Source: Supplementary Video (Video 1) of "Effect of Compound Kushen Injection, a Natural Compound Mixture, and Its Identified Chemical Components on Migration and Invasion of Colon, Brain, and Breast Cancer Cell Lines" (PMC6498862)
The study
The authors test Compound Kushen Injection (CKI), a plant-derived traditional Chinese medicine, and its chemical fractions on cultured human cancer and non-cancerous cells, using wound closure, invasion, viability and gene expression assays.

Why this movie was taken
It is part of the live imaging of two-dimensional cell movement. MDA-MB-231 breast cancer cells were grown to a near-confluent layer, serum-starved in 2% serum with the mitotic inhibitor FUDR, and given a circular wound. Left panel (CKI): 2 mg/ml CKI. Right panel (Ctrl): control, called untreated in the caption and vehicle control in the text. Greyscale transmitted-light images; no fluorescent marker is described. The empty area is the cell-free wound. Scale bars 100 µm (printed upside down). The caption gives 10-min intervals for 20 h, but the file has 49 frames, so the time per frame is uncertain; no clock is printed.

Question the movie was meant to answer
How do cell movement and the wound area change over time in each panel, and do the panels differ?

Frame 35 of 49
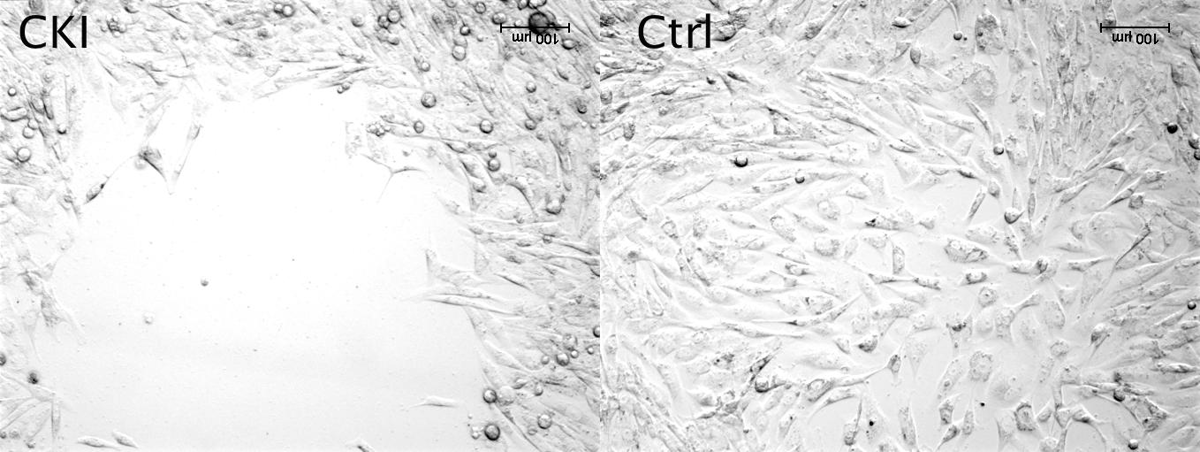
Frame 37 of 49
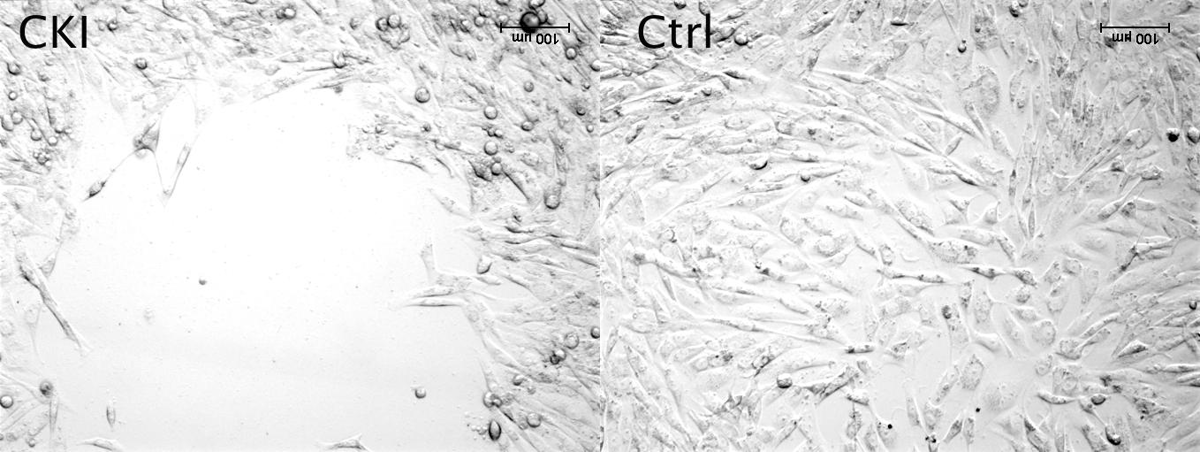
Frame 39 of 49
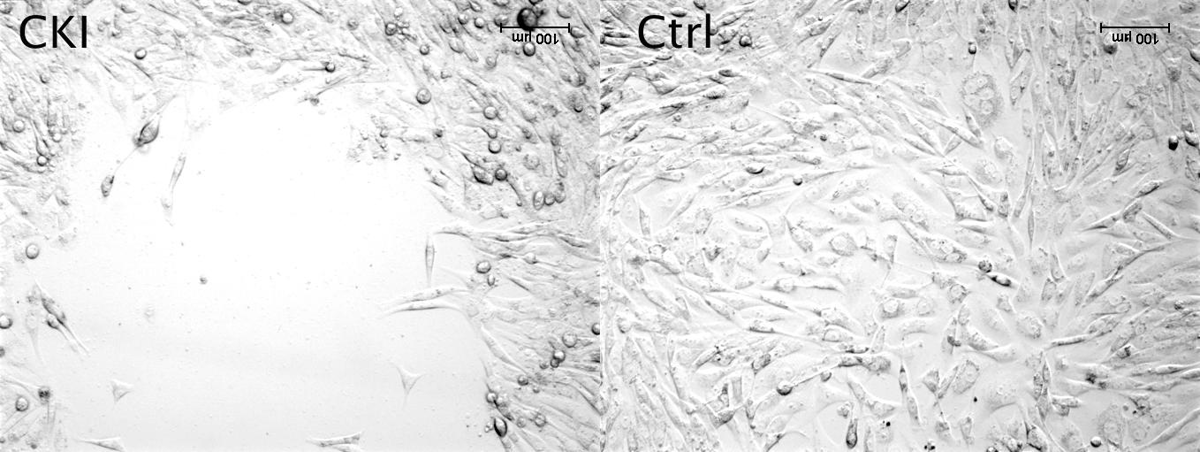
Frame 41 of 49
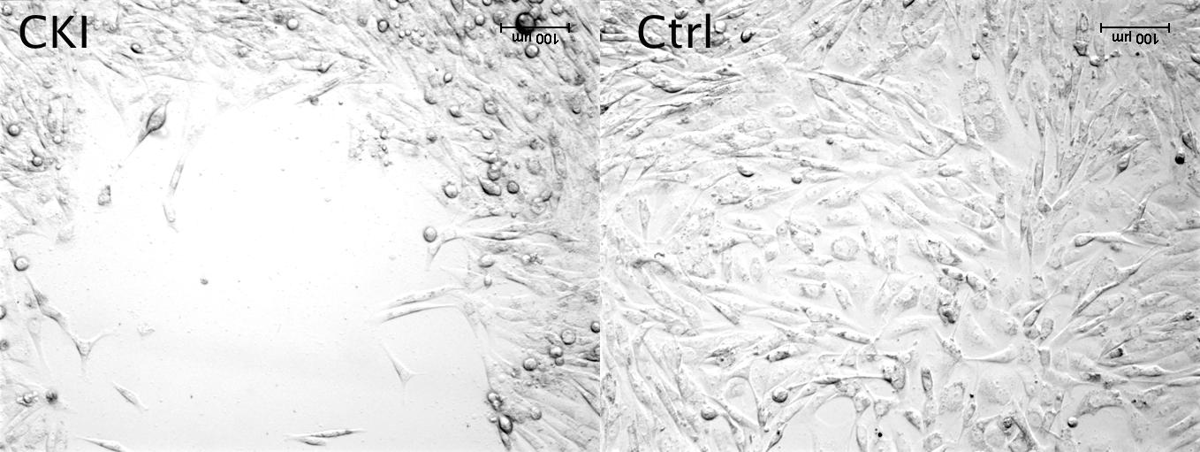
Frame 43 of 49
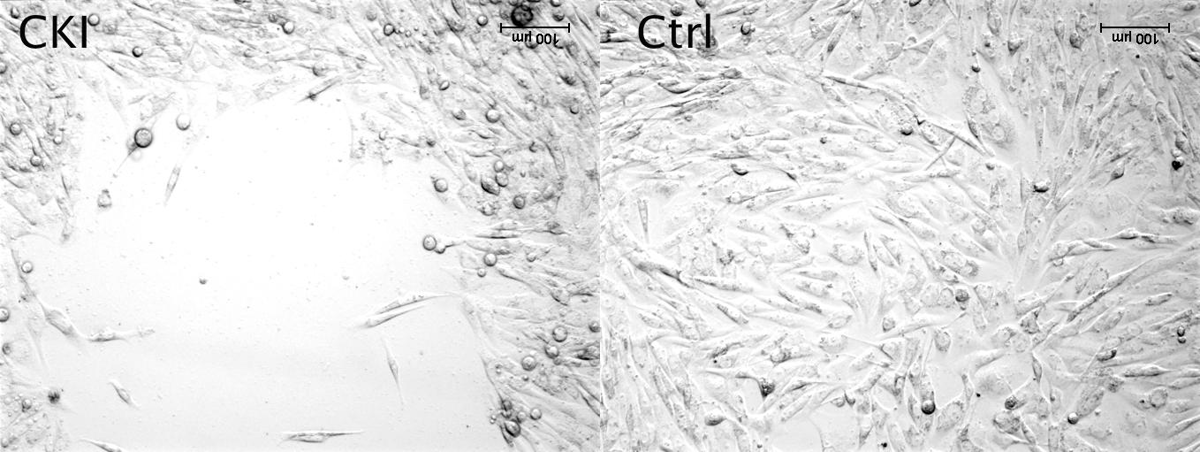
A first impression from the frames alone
Division-like sequences recur late despite the mitotic inhibitor. Seen: the order sphere, lobes, smaller bodies, flattening recurs in several places. Under CKI it occurs on the right layer in frames 35-42, lower on the right layer in about 40-43 (a sphere breaks into lobes, then two small spheres appear), and at the upper left in 42-49. Known: FUDR blocks thymidylate synthesis, but cells past S phase can still divide and serum thymidine can allow salvage. Inference: the block may be leaky or wear off late, so some late CKI rounding may be mitotic instead of toxic, and closure may not report migration alone. Reversible blebbing without division is the main alternative.

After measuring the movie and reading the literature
A few cells seem to divide despite blocker
In one wound-healing movie run with a drug meant to stop cell division, 3 of 8 rounding events examined (two in the treated panel, one in the control) look like cells that split and spread again, but nothing in the movie stains DNA, so division is inferred from shape.

The tests that would decide this cannot be run: there is no DNA or mitotic label, no EdU, no nuclear count and no well without FUDR, and my attempt to measure event rates failed. What follows is a reading of shapes.

The assay is meant to isolate migration: cells sit in low serum with FUDR, which starves DNA synthesis of thymidylate. The first reader saw late sequences that look like division. I examined eight rounding sequences: three split and spread again (two CKI, one control), three are unresolved and two speak against division. Two of the reader's own four pass.

At the CKI upper-left edge a cell becomes a sphere for four frames, lobes at 46, resolves into two touching spheres at 47-48 and lies as separate spread pieces at 49, the last frame. The two bodies together hold 1.18 and 0.89 of the mother's volume. In the CKI right layer a sphere lobes at 38, gives two unequal bodies by 40 and flattens as a pair; the volume ratio is 1.19 at frame 40 but 1.70 at 39. Drift and repeated frames are excluded.

The lower-right CKI sequences go the other way. One lobed cell becomes a single sphere again; another sphere lasts nine frames, then breaks into small bodies that do not spread. These may be blebbing or death, and the paper measures a modest rise in apoptosis with CKI.

The useful correction is in the control. A sphere lobes at 24-26 and flattens by 28 into spread cells with about three nuclear outlines. A second round cell lay beside it, so the lineage is not exact. The control event the reader listed, at 44-46, is seen only as crescents and stays unresolved. So the sequences are not confined to late frames or to CKI, and 'wears off late' is not supported.

The cause is untested. FUDR was present 12-18 h before imaging. If the file spans 20 h, these events fall about 21-38 h after addition, more consistent with leakage or salvage than with cells finishing G2; the frame interval is unknown. The nearest paper I opened, a review, already describes salvage by thymidine in the medium. CKI alone shifts this line towards G1 without a significant fall in S phase.

The source passages and figures examined, including the live-imaging figure, report neither residual division nor a check of the block. Whether division changes wound closure is not shown. This is an ordinary caution about the assay, drawn from one movie.

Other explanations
1. Reversible blebbing without division (about 0.12 as explanation of all 3 passing sequences). For: many lobes at 38 and 46; one lower-right CKI cell lobes and is a single sphere again. Against: two volume-matched spheres, then separate spread pieces at upper left; nucleated spread cells in the control.
2. Apoptotic fragmentation (about 0.05 for all 3; likely for at least one of the other 5). For: a sphere lasting nine frames leaves small unspread bodies; Fig 3G shows MDA-MB-231 apoptosis about 2% to 3.4% with CKI. Against: products attach and flatten in the 3 passing sequences.
3. Touching neighbours or floating cells (about 0.03 for all 3). For: crowded CKI layer; a small round cell beside the control mother at 22-23; debris beside the upper-left mother. Against: two bodies replace the mother in place, with matching volume, at upper left.
4. Multipolar or failed cytokinesis (a sub-case of division, about 0.25 for at least one event). For: 4 or more lobes at 46 and 24-26, a possibly multinucleate control product. Against: cytokinetic blebs and pre-existing bodies explain the lobes; no DNA stain.
5. Drift, splice or repeated frames: excluded.

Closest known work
NEAREST OPENED: PMC8509769 (passages), a review of DNA-synthesis block. FdU blocks thymidylate synthase; thymidine in the medium lets cells make dTMP by salvage and reverses the block; protocols should be verified for each line. Same: known ways for the block to be incomplete. Differs: no wound assay, CKI or MDA-MB-231 movie. What is left as new: only that 3 of 8 sequences in this one movie look like division under this protocol.
PMC6345000 (passages): 2 mg/ml CKI in MDA-MB-231 raises G1 at 24 h and lowers G2/M at 12 h, with no significant fall in S phase. Same: drug, dose, line. Differs: no FUDR mentioned in the passages read, flow cytometry, no live division.
PMC7529912 (not opened; search abstract): fibroblast wound healing with mitomycin C; other drug and cell.
PMC12578354 (not opened; search abstract): modelling of migration and division in cancer-cell wound closure.
PMC11249241 (not opened; search abstract): tolerance to FUdR in DT40 cells; no migration.
PMC6498862: the source (opened).

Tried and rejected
Automatic round-cell counts: rejected, as they counted texture and rose with cell cover in both panels. Rate comparison between panels: not made, because eye survey was uneven (CKI right 2-49, even frames only at first; CKI left and upper left 34-49; control tiles in part). 'Late only': rejected by the control sequence at 22-31. Tripolar reading at upper left: not adopted, debris lay beside the mother. Volume test: works at upper left (1.18, 0.89) and at one right-layer frame (1.19); it failed at right-layer f39 (1.70) and in the control at 44-45 (about 1.85), could not be fitted for CKI lower right 28-29, and was unstable for control 22-23.

